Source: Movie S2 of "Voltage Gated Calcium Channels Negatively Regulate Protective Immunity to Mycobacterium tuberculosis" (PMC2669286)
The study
The authors test what L-type and R-type voltage gated calcium channels do in immune cells (dendritic cells, macrophages, blood mononuclear cells) responding to mycobacteria, using blocking antibodies and siRNA.

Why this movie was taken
It is one of three live-imaging movies of dendritic cells differentiated from BALB/c mouse bone marrow with the M. tuberculosis protein CFP-10. Here the cells were incubated for 1 h with an antibody to the L-type channel, then loaded with the calcium dye Fluo-3-AM (green, brighter when intracellular calcium rises). The companion movies show cells without antibody and cells with an R-type antibody. Single panel, laser-scanning confocal, 60x objective, one frame every 2 s. The recording had 90 frames; the movie shows frames 7 to 55. M. tuberculosis whole cell lysate (10 µg/ml) was added at recording frame 15 (30 s), about the 9th frame of this movie; earlier frames are baseline. No printed clock or scale bar.

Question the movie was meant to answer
Does intracellular calcium change in these antibody-treated cells after the lysate is added, and if so, when, in which cells and by how much?

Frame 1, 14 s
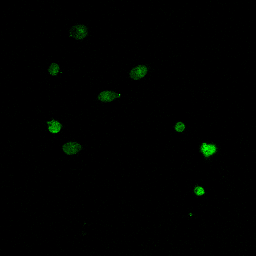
These dendritic cells, matured from mouse marrow with CFP-10, are at rest before stimulation, and their Fluo-3 reports free calcium while L-type channels are occupied by antibody. Resting immune cells generally hold cytosolic calcium near 100 nM by pumping it out of the cell and into the endoplasmic reticulum. In other work, microbial ligands binding surface receptors can trigger IP3-driven store release and then entry through the plasma membrane, a signal that shapes cytokine output and maturation. In dendritic cells, L-type channels have also been linked to ryanodine receptors on the stores, so the antibody could alter either entry or release. The lysate, due at 30 s, will test whether these cells can still raise calcium.

At this baseline moment the nine or so cells differ widely: most are dim, while a lobed cell is brightest and a small round neighbour and a ruffled cell are intermediate. Fluo-3 is not ratiometric, so the brighter cells may have higher calcium, but more dye or a thicker cell body could explain it equally well. Each cell must therefore be compared with its own baseline. The darker patches inside several cells are probably organelles or vacuoles that exclude dye. One frame cannot show whether any cell is already oscillating.

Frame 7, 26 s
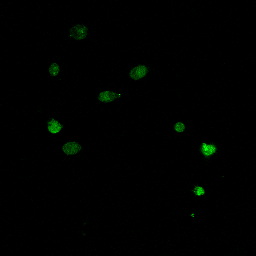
The dendritic cells mostly hold a steady resting calcium level through these 12 s, still before the lysate. Eight of the nine keep their Fluo-3 signal within a few percent of their own starting value. The lobed cell is the exception: its signal falls by about a fifth between 18 and 24 s and then levels off, while its neighbours do not dim, so general bleaching cannot explain it. Its calcium may be settling slightly, or its cell body may be thinning or moving out of the optical section. The ranking from the lobed cell down to the dim ones is unchanged. None of the cells shows a spike or a wave crossing its body, which answers the earlier question in part: there is no fast spontaneous oscillation, although cycles slower than this window remain possible. Steady signal implies that calcium leak and pumping are balanced in most cells.

The cells are not inert: the ruffled cell reshapes its edge protrusion and the small bright cell's fringe shifts, probably through actin-driven membrane movement, without an accompanying whole-cell calcium rise. This gives a nearly flat baseline for judging the response to lysate.

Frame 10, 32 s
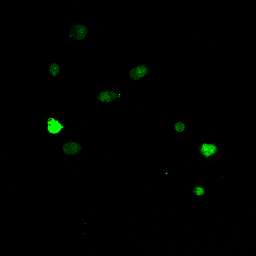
One dendritic cell, the ruffled one, floods its whole cytoplasm with calcium within a single 2 s step, just after the lysate was due. Its Fluo-3 signal holds at baseline through 30 s, then saturates at 32 s, so the true peak is hidden. Its outline barely changes, which argues against thickening or a focus shift. Filling this fast suggests regenerative store release, channel entry, or both, spreading faster than the sampling can resolve. Antibody on L-type channels therefore does not prevent a large rise in this cell.

The lobed cell also begins to rise, gaining about a quarter in this step after holding steady, well beyond its earlier flicker. The fringed cell and several dim cells instead dip by up to about a fifth, the late-lying dim cell beside the ruffled one most of all. A dip shared by unrelated cells is probably a small focus or fluid disturbance from the addition, not a calcium fall. A floating speck is swept aside by 30 s and the fluid between cells brightens faintly from 32 s, so lysate probably arrives about now. Sharing the bath has not produced a synchronous response, perhaps because receptor number, store filling or lysate arrival differs between cells. The timing fits a lysate trigger, but fluid disturbance or a chance spontaneous spike remains possible.

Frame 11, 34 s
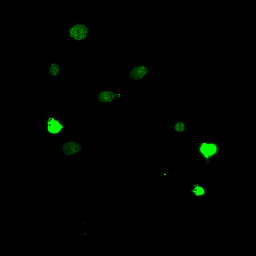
Calcium now surges in three more dendritic cells within one 2 s step. The lobed cell, already climbing at 32 s, and its small bright neighbour both reach saturation, while the ruffled cell stays saturated. The large round dim cell, far from these three, jumps to about 2.5 times its baseline Fluo-3 signal through its whole body without saturating, so its rise can be read directly. Four cells firing within about 4 s of the lysate's due time make chance spontaneous spikes unlikely, though a response to fluid disturbance is still possible. L-type antibody clearly does not abolish the rise, but its effect on size cannot be judged from this movie alone.

Cells recruit individually: dim cells close to the ruffled and lobed cells remain flat while a distant dim cell responds, which argues against a fast signal passing between neighbours or a simple lysate front. The three cells that saturate started brightest, so they may have been more primed, or heavier dye loading may push them to saturation sooner. The small cell's thin processes now show clearly, probably revealed by calcium-bound dye rather than newly grown.

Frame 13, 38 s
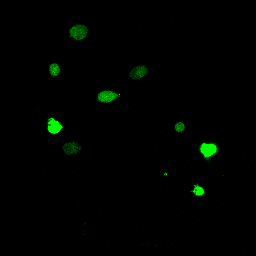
Calcium signalling now reaches more of the dim dendritic cells, so responsiveness is not confined to cells that started bright. The large round cell holds about 2.4 times its baseline through 38 s, so its jump was a real, lasting rise. The tapered oval cell reaches about 2.6 times its baseline throughout its body by 36 s, then slips back slightly by 38 s, just as the small oval cell beyond it rises to about 2.2 times. None of these three saturates, so their rises can be read directly; the tapered cell's early dip may mean that pumps are already returning calcium to the stores or outside, though it is only one frame. The round cell beside the lobed one also starts upward at 38 s.

The three strong responders stay saturated, the ruffled cell for at least 6 s. Release or entry is probably still matching removal there, although clipping would hide a partial decline. Onsets spread from 32 to 38 s suggest that each cell crosses its own threshold, perhaps set by receptor number, IP3 build-up or lysate arrival. The dim cell beside the ruffled one and the other large oval cell show no rise.

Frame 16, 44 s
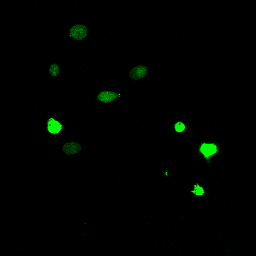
Another dim dendritic cell, the seventh to respond, now mounts a large calcium rise: the round cell next to the lobed one, starting upward at 38 s, climbs through its whole body by 40 s and saturates by 42 s, about 10 s after the lysate was due. A strong response therefore does not require a bright start. One small compartment, probably a vacuole, stays dark as calcium-bound dye fills the cytoplasm around it.

Other cells are recovering at different rates. The small oval cell falls most of the way back within about 4 s of its peak, the tapered cell loses about half its rise by 44 s, so the dip seen earlier was real, and the large round cell is only beginning a slow decline, still at about twice its baseline. Calcium pumps probably outpace release at different speeds in each. The ruffled, lobed and small bright cells stay saturated for 10–12 s, suggesting continued release or entry, possibly through channels other than L-type. The ruffled cell also rounds off its pointed side, probably through actin contraction.

The late firing beside the lobed cell weakens my earlier argument against neighbour signalling, since a slow diffusible signal could fit, though the dim cell beside the ruffled one remains flat.

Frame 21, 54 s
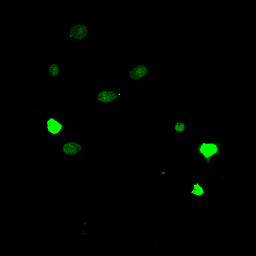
The round dendritic cell beside the lobed one now clears its calcium. The saturated part of its cytoplasm shrinks from about 44 s and is gone by 50 s; the Fluo-3 signal then falls quickly and slows as it nears baseline at 52–54 s. A brief release ended by pumping into the stores and out of the cell would give this shape. The large round and tapered cells also keep declining, to about 1.3 times baseline by 54 s. The ruffled, lobed and small fringed cells remain saturated for 20–22 s, so their release or entry probably continues, although dye saturation could hide a partial decline.

The small oval cell fires again: it peaks at 48 s at about 1.9 times its baseline, nearly matching its first peak 10 s earlier, and is back to rest by 52 s. Such a repeat suggests that its stores refill or its entry reopens within seconds. The dim cell beside the ruffled one, which I had called flat, climbs slowly from about 46–48 s, so a late threshold or a slow neighbour signal are both possible. The fringed cell's processes become fewer and blunter as the cell body fills the gaps between them; the cell as a whole does not shrink, so this looks more like local spreading or webbing than retraction. With L-type antibody present, cells still differ widely in onset, size and duration.

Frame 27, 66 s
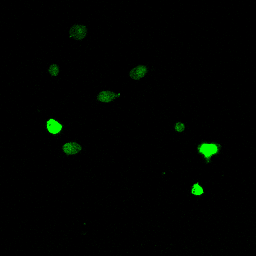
The late-responding dendritic cell beside the ruffled one now completes a calcium transient: its Fluo-3 signal climbs through the whole body to a peak at 58–60 s, about twice its level before the lysate, eases by about 62 s, and stays above its 54 s level at 66 s. It never saturates, so this rise over some 10 s, unlike the ruffled cell's 2 s jump, probably reflects slower release or entry that pumps soon match. Its peak comes about 26 s after its neighbour fired, so any signal between them would have to be slow; a late threshold of its own fits as well.

The ruffled, lobed and small fringed cells remain saturated for 32–34 s, so L-type antibody does not prevent prolonged elevation in them. The fringed cell smooths its outline by spreading: its fringed side fills in between the remaining processes, the opposite edge stays put, and its area is about 15% larger than at 34 s. The small dark compartments near that margin may be gaps enclosed between merging processes, or vacuoles. The lobed cell extends thin processes from both flanks. The round cell beside the lobed one dims a little further, and the remaining dim cells stay quiet over this interval.

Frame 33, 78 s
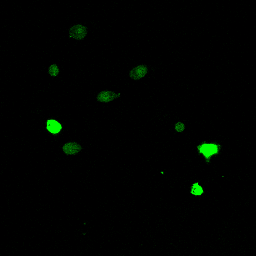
One dendritic cell is still signalling in pulses while the others have settled. The small oval cell fires a third time: its Fluo-3 signal starts up at 74 s, peaks at 76 s at about 1.7 times its baseline and is nearly back by 78 s. It had no such pulse before the lysate, and its three peaks at 38, 48 and 76 s get smaller, which fits repeated brief release from stores that are refilled each time. L-type antibody therefore permits repetitive signalling in this cell.

The ruffled, lobed and small fringed cells remain saturated 44–46 s after they fired. In phagocytes, store-operated entry is a major route for calcium signals [PMC4824159], so calcium probably still enters by that or other routes not blocked by this antibody. Failing pumps or a damaged membrane could also hold calcium high; the cells keep their dye and sharp dark compartments, which argues against gross rupture but not milder injury. The lobed cell's flank processes are now longer and brighter, so its edge remains active.

The late responder beside the ruffled cell dims further, consistent with pumps completing its recovery. The other dim cells stay near their recent levels, perhaps because their receptors or stores have become less responsive.

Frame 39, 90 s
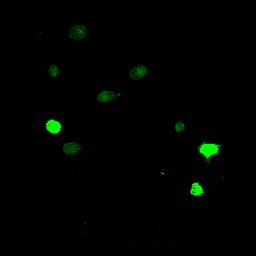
The dendritic cells stay split between sustained calcium elevation and quiet recovery, with no new rise. The ruffled, lobed and small fringed cells are still saturated 56–58 s after firing, so in these three any effect of L-type antibody is not to shorten the response to a brief transient. Continued entry through unblocked routes remains the likeliest support, but a minute without visible recovery fits impaired calcium removal or mild injury equally well.

The fringed cell keeps spreading on its fringed side, gaining about 10% in area since 78 s and about a third since it fired. A few more dark spots appear along that advancing margin, probably gaps enclosed between merging processes or vacuoles shifting into the optical section; its saturated region is growing, which argues against a falling calcium level as their cause. The ruffled cell loses its remaining corner and becomes rounder, consistent with continued cortical actin contraction under high calcium, so high calcium accompanies opposite shape changes in these two cells.

The late responder and the other dim cells, including the small oval one, hold low Fluo-3 signals, so their pumps keep pace with any leak and none fires in this interval.

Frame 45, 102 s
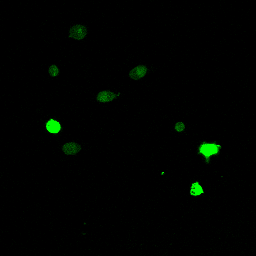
The dendritic cells hold the same split for another 12 s, with no new calcium transient and no recovery in the three sustained responders. The ruffled, lobed and small fringed cells are still saturated 68–70 s after firing. The fringed cell's dark spots persist without spreading, as expected of dye-free gaps or organelles rather than falling calcium, although clipping still hides modest changes. The cell also continues to widen slowly. This plateau fits continued entry through routes the antibody leaves open, but impaired removal or mild injury remains possible.

The round cell beside the lobed one and the late responder keep low Fluo-3 signals close to highly elevated neighbours, so high calcium in one cell is not restarting the next. Of nine cells, three have stayed high, one made a large transient that saturated, four rose to about 2–2.6 times baseline without saturating, one of them repeatedly, and only the large oval cell showed no response. Whether L-type antibody changed those proportions needs the no-antibody movie.

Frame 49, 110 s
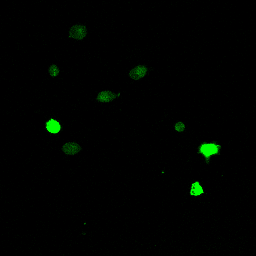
The dendritic cells show no new transient over these last 8 s: the ruffled, lobed and small fringed cells keep their calcium high 76–78 s after firing, and the others stay low. The lobed cell's thin lower process is too dim to saturate, so its Fluo-3 signal can still be read. It dims by about a quarter to a third, and the cell's whole signal falls by about 6%. This may be the start of a calcium decline hidden in the clipped cell body, or the process may simply be thinning or leaving the optical section. The fringed cell keeps its dark spots and still enlarges slightly, with no sign of falling signal.

Entry and removal are therefore probably still near balance in the ruffled and fringed cells, through routes the antibody leaves open, and perhaps starting to tip toward removal in the lobed one; mild injury is not excluded. The movie ends before any of them clearly recovers, so the duration of their response is unknown. It shows that L-type antibody permits strong, prolonged rises in some cells; whether it enhances or reduces them requires the companion movies.

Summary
Dendritic cells keep cytosolic calcium low by pumping it into stores and out of the cell; a stimulus raises it by store release, entry or both. With L-type antibody present, Fluo-3 signals were steady from 14 to 30 s, apart from a one-fifth fall in the lobed cell. After the lysate was due at 30 s, eight of nine cells responded, each in its own way. The ruffled cell jumped to saturation at 32 s, and the lobed and small fringed cells by 34 s; all three stayed saturated to 110 s. The large round cell jumped to about 2.5 times baseline at 34 s and declined over some 20 s. The tapered cell peaked at 36 s and recovered slowly. The small oval cell fired three brief pulses, at 38, 48 and 76 s. The round cell beside the lobed one saturated by 42 s and was near baseline by 54 s, so its pumps probably overtook a brief release. The dim cell beside the ruffled one rose from about 46–48 s, peaked at 58–60 s and declined. Only the large oval cell stayed quiet. Sustained elevation probably needs continued entry through routes the antibody leaves open, though impaired removal or mild injury remains possible.

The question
Largely answered. Calcium rises after the lysate time: seven of nine cells respond by 42 s and an eighth from about 46–48 s. Peaks in the unsaturated cells are about 2.6 times baseline (tapered), 2.5 (large round), 2.2 (small oval) and 2.0 (late responder); four cells clipped, so their peaks and any partial decline are hidden. In the companion movie without antibody, none of 24 measured cells rose by more than about a quarter, although a step in background at about 28–30 s suggests that lysate was added. With R-type antibody, nine of ten measured cells rose sharply at 42–48 s and all nearly recovered by 110 s. The large rises therefore go with channel antibody, and prolonged saturation only with the L-type antibody. This is one field per condition, without an isotype antibody or a mock addition; the no-antibody cells also look more granular, so the cause is not proven. The absence of rises without antibody makes fluid disturbance alone an unlikely trigger.

In human dendritic cells, a proposed model has L-type channel activation triggering store release through ryanodine receptors [PMC4512153]. An antibody might act on that link or change entry by other routes; this movie cannot tell which.

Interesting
1. The three cells brightest at rest were the only ones that stayed high, whereas the initially dim round cell saturated and recovered. Bright cells may be primed, more heavily loaded with dye or already stressed. The association is clear but rests on three cells. Ratiometric Fura-2, a viability dye, and calcium removal or a store-operated channel blocker during the plateau would separate these.

2. High calcium accompanied different shape changes. The ruffled cell rounded up, while the fringed cell spread on one side, enlarging by roughly 40% as it filled the gaps between its processes, and the lobed cell extended flank processes. Calcium may drive contraction in one cell and protrusion in another, but edges also moved at baseline, and brighter dye reveals thin edges, so confidence is low to moderate. An actin reporter with BAPTA or a myosin inhibitor would test it.

3. Onsets spread over about 16 s, two late responders lay beside early ones, and one cell pulsed repeatedly. Private thresholds or a slow released signal such as ATP could explain the spread; confidence in signalling is low. Apyrase, purinergic blockers, fast perfusion and sparse plating would discriminate.

